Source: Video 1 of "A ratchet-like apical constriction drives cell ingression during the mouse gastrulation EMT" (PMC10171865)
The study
The authors culture intact mouse embryos outside the uterus at about embryonic day 7.5, film the epiblast (an epithelial layer) around the primitive streak in 3D, and measure cell shape and behaviour over time.

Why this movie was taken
To follow whole cell outlines in depth as well as at the surface. The embryo carries a recombined Rosa26 mT/mG reporter (made with Sox2-Cre), which puts GFP on cell membranes; no mutant or drug treatment is described. Membranes appear dark on a light background. Left panel: optical cross section (y vertical, z horizontal), labelled apical at the left, then basal, then mesoderm to the right. Right panel: apical surface view (x horizontal, y vertical). The pink overlay appears to mark one followed cell; the caption does not explain it. Images are single optical planes, denoised and deconvolved. Frames are 10 min apart over 70 min, with a printed clock. No scale bar is visible.

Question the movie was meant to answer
What happens, if anything, to the surface outline, shape and position of an individual epiblast cell over time?

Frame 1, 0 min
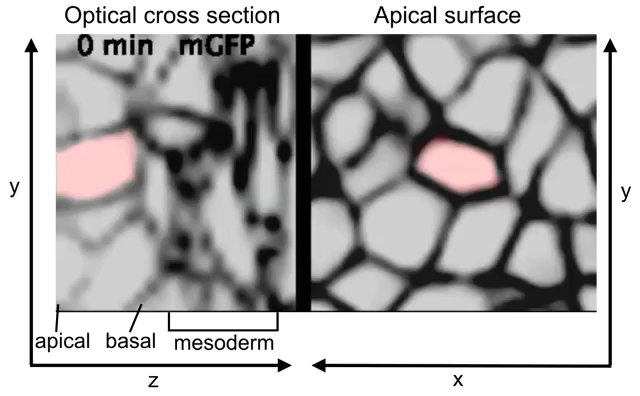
The epiblast at the primitive streak is an epithelium whose cells can leave to become mesoderm, and this frame catches the followed cell while it is still a full member of the sheet. Membrane GFP outlines both epiblast and mesoderm, because Sox2-Cre recombines in the epiblast and mesoderm descends from it. Epiblast cells are held together near their apical surface by adherens and tight junctions, linked to actomyosin, and rest basally on a basement membrane. From other work, cells at the streak lose that membrane, shrink their apical surface, release their junctions and move out basally, an epithelial-to-mesenchymal transition. The film tests whether and how one cell's apical outline changes as its body shifts in depth, within a sheet that must stay sealed.

At 0 min the marked cell reaches from the apical surface to the basal side as a stout block, with a broad apical end and no narrowed neck. Its apical face is an elongated polygon, smaller than several neighbours but still wide open, and neighbours enclose it on all sides. Below it, mesoderm cells are elongated and loosely packed, with dense membrane patches that are probably protrusions or cell contacts seen in section. Whether this cell is already committed to leaving cannot be told from one frame.

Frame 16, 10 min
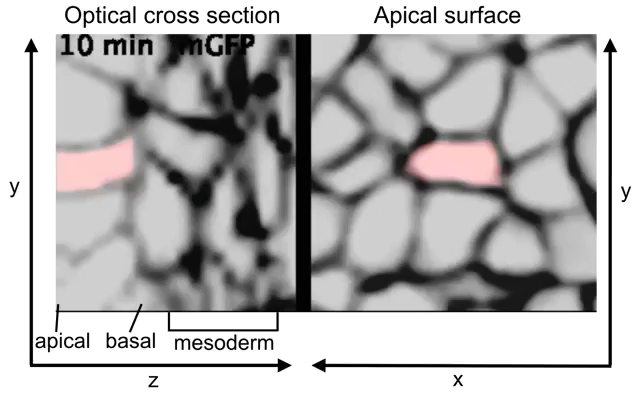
The followed cell is changing shape at its surface without yet giving up apical area. Its apical face has lengthened along x and flattened along y, from a hexagon to a longer, straighter-sided outline that tapers at one end, while the area enclosed looks about the same. Some junctions must therefore have lengthened as others shortened, probably through uneven actomyosin tension along them. Pulling by neighbours, which have also changed outline, could do the same, and membrane GFP cannot separate the two.

In depth, the cell body is thinner along y and more even in width, yet it still spans from apical surface to basal side. A slightly different section plane could add to that thinning. The cell has no apical neck and no basal bulge, so there is no sign of exit yet. Mesoderm cells beneath have changed shape and arrangement more, as expected of loosely attached cells, though some may simply have moved through the plane.

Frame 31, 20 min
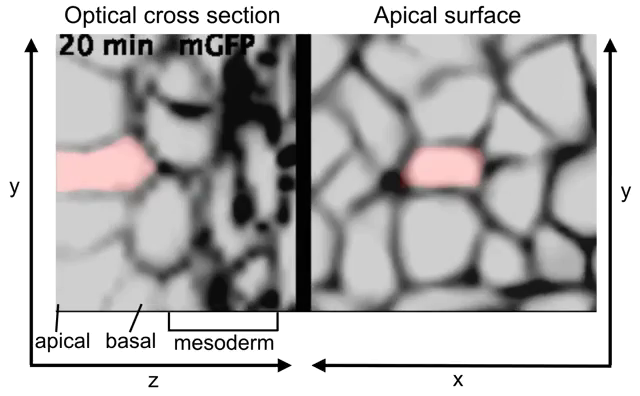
The followed cell is beginning to shift its body basally as its apical surface starts to shrink. Its apical face has shortened along x and lost a little height, enclosing only about an eighth less area than at 10 min. The large neighbour bordering one long side keeps a broad face, so the whole sheet is not contracting evenly. Actomyosin pulling on this cell's junctions would explain the loss, although one small 10 min step cannot distinguish lasting constriction from a fluctuation.

In depth, the blunt basal end has widened and drawn out into a point that reaches between two rounded cells beneath. The apical end is no narrower in this section, so the basal change is the larger one so far. Cytoplasm squeezed from the apical side could fill this bulge, or the basal side could be actively protruding where the basement membrane is weakened; neither force nor matrix is labelled, and a shifted section plane could exaggerate the point. The cell still reaches the apical surface, without a thin neck, and remains enclosed by neighbours, so it has not left the epithelium.

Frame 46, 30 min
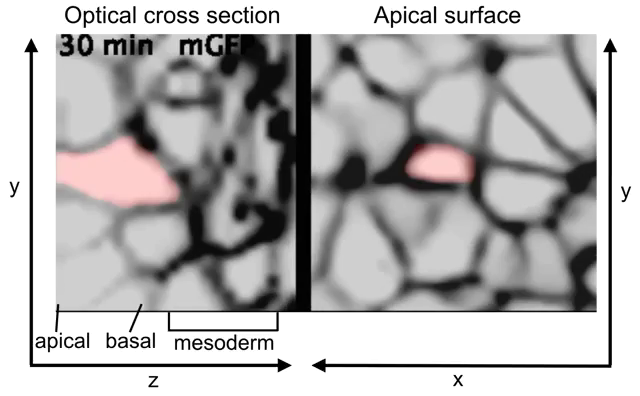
The followed cell is turning from a column into a wedge, with its bulk shifting basally while its apical surface shrinks faster. Its apical face has shortened further along x and rounded off on one side, losing nearly a quarter of its area. A second, larger loss in a row favours constriction over the fluctuation I allowed for at 20 min. Both losses came mainly from shortening along x, so the end junctions drew together while the height along y hardly changed. Membrane GFP is dense along much of its border, more than along most other borders here. The shrinking surface may be crowding or folding membrane, but this border was at least as dense at 0 min, before any shrinkage, so density alone is weak evidence for it.

In depth, the apical end is about a quarter narrower, the middle and basal part have swollen, and the tip has advanced to the edge of the mesoderm, between rearranged cells. The cell's sectioned area has grown, so cytoplasm has probably moved into this plane from along x, or the section has shifted. Squeezing from the apical side and active basal protrusion both remain possible. The cell still holds an apical face within the sealed sheet, so it has not detached.

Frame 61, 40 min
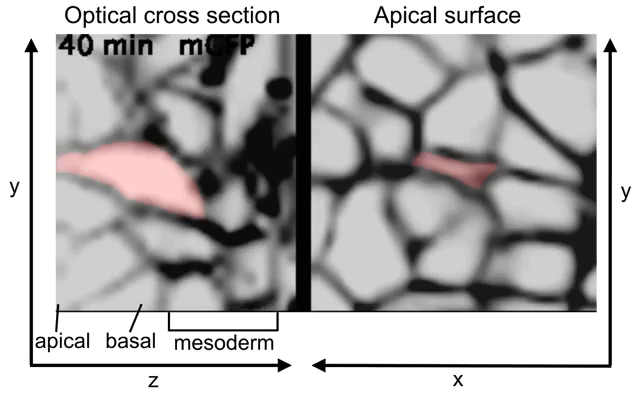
The followed cell has become bottle-shaped, as its apical surface closes faster and its body pushes further basally. Its apical face loses a little over a third of its area in this one step, against about an eighth and then nearly a quarter in the last two, and now encloses less than half of what it did at 10 min. The loss has changed direction: after shortening along x, the face now flattens along y into a sliver and becomes longer again along x, so the junctions at its ends shortened while the long sides persisted. Uneven actomyosin tension could do this, as could neighbours pressing in from both long sides. Membrane GFP now fills much of the sliver, probably because borders or folded apical membrane are too close to resolve.

In depth, a narrow apical neck leads to a swollen body, and the tip has advanced into the mesoderm layer and bent along y between cells there. Neck and sliver agree across the two views, so a shifted section alone is unlikely to explain the change. The cell still holds its apical attachment, and neighbours closing around it leave no visible gap.

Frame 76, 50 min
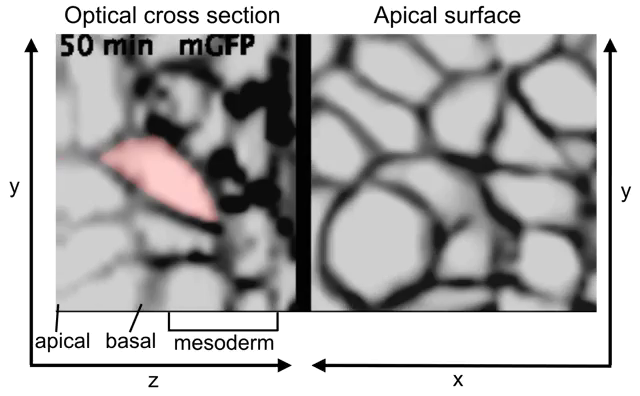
The followed cell has given up its apical surface and is now leaving the epiblast. No face of it is marked at the surface, where neighbours from both long sides now meet along a shared, membrane-dense border with no visible gap. The sheet therefore seems to have stayed sealed, probably because neighbours formed new junctions as the cell's own closed; junction proteins are not labelled, so their order is unknown.

In depth, the cell's apical end has pulled back to a taper roughly halfway through the epiblast, while its leading tip has advanced only slightly further into the mesoderm layer. This step is thus mainly rear retraction, as expected once apical adhesion is released under actomyosin tension, although a thread too thin to resolve could remain. The cell's sectioned area has also fallen, probably because part of it lies outside this plane. It still straddles both layers, so exit is incomplete. A large nearby epiblast cell has rounded, possibly for division.

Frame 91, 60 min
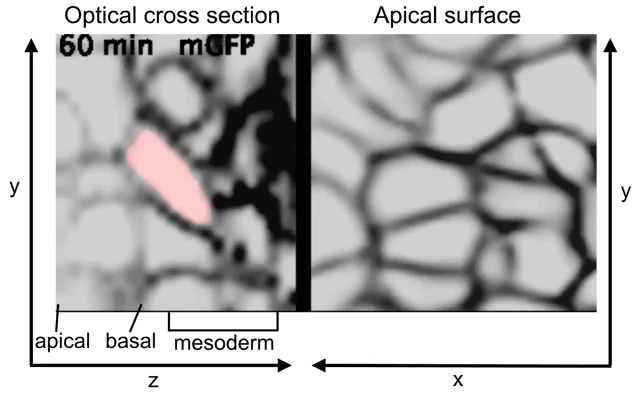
The followed cell has almost cleared the epiblast, with its rear drawn inward while its leading tip has not advanced. In depth, its pointed apical end has become blunt and now lies near the basal side. The cell is about 15% shorter, as expected if cortical tension recoils the rear after apical release. It is also turning: its long axis now leans about 50 degrees from the apical-basal direction, up from about 35 at 50 min, so part of the rear's gain in depth comes from tilting toward the plane of the mesoderm layer. The stalled tip argues against strong forward pulling in this interval, although a tip bending out of plane would look similar. No thread to the surface is resolved, and epiblast neighbours occupy the space it vacated.

At the surface, the membrane-dense border where the cell disappeared persists without a gap, which supports lasting closure. The large rounded epiblast cell nearby is no longer recognisable, and two faces on that side of the border share a complete, straight boundary. These could be daughters of a division, but they could equally be the cell that lay between the rounded one and the closure, with its neighbour, both widened as the rounded cell shifted; 10 min sampling cannot decide. Either way, the sheet remodels without losing continuity.

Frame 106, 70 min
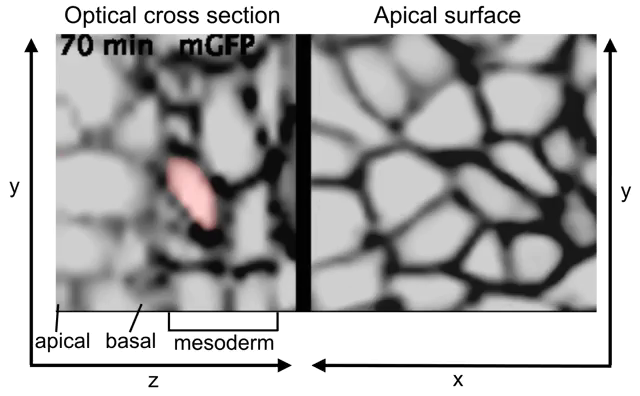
The followed cell has now left the epiblast and lies in the mesoderm layer, completing its ingression. Its rear has again moved much further in depth than its leading tip, clearing the basal side and leaving a compact spindle about a quarter shorter than at 60 min. The spindle has also tilted further, to about 60 degrees from the apical-basal direction, so it now lies closer to the plane of the mesoderm layer than to the axis along which it left. Rear withdrawal has therefore dominated since apical release, probably through cortical contractility, with reorientation adding to it. Its sectioned area has fallen by over a third, so part of the cell probably extends out of plane. Dense membrane patches border both ends, perhaps contacts or protrusions of this cell or of its mesoderm neighbours. Its position is mesodermal, but its molecular identity is not labelled.

Broad epiblast cells fill the apical side behind it, and surface faces have changed shape without opening a gap. Borders look thicker across the whole surface, so a changed plane or contrast is likelier than local junction reinforcement. The two faces suspected to be daughters still adjoin, which does not settle division. Across the film, apical area shrank unevenly while the body moved basally, followed by surface loss, rear withdrawal and tilting.

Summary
The epiblast at the primitive streak is a sealed epithelium that supplies mesoderm by releasing cells basally. This movie follows one cell through that exit. At 0 min it spans the sheet as a stout block with an open apical face. By 10 min the face changes shape without losing area, then shrinks by about an eighth at 20 min, nearly a quarter at 30 min and a little over a third at 40 min. Meanwhile the basal end points at 20 min, swells and reaches the edge of the mesoderm at 30 min, and pushes into that layer at 40 min, leaving a narrow apical neck. By 50 min the apical face is gone, and neighbours meet without a visible gap. The rear then withdraws while the tip barely moves in depth, and the cell tilts as it shortens. By 70 min it is a compact spindle in the mesoderm layer, lying closer to the plane of that layer than to its exit path. Ingressing mouse streak cells are known to constrict apically and then delaminate basally [PMC7616279]. Actomyosin constriction, junction release and cortical recoil probably drive the sequence here, but only membrane is labelled.

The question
The followed cell's surface outline shrinks unevenly and disappears, its body changes from block to bottle to spindle, and it moves from epiblast to mesoderm layer. The movie answers this clearly for this cell. The outline loses area along x from 10 to 30 min and along y from 30 to 40 min, as the body shifts basally; 50 min shows surface loss, and 70 min shows completed exit. The two views agree, which makes a shifted plane an unlikely explanation for the main sequence. It remains one cell sampled every 10 min, so the movie cannot show how typical it is, what forces act, or whether shrinkage pulses between frames.

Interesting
1. The apical face changes its axis of shrinkage: it shortens along x by about a quarter from 10 to 30 min, then collapses along y while lengthening again, so at 40 min it is a sliver as long along x as at 0 min. Different junctions may shorten in turn, or neighbours may press from both long sides at the end. I am fairly sure of the shapes, unsure of the cause. Faster imaging of myosin and ZO-1, with laser cuts of individual junctions, could separate these.

2. After apical release, the rear travels much further in depth than the tip (50 to 70 min), while the long axis tilts from about 35 to 60 degrees away from the apical-basal direction. Exit may then depend more on rear contractility than on forward pulling, with some of the rear's gain coming from turning into the mesoderm layer. I am moderately sure, because the tip could bend out of plane. Full 3D segmentation, then local myosin inhibition, would test it.

3. A large cell near the closure, but not touching it, looks rounded at 50 min, just as the followed cell leaves the surface, and two adjoining faces are seen nearby at 60 min. Epiblast nuclei are known to divide near the apical surface [PMC3704669], so this may be a division that helps fill vacated surface. The faces could instead be other neighbours that widened, and the timing may be chance. I am unsure; a nuclear label and tracking of many exits would tell.

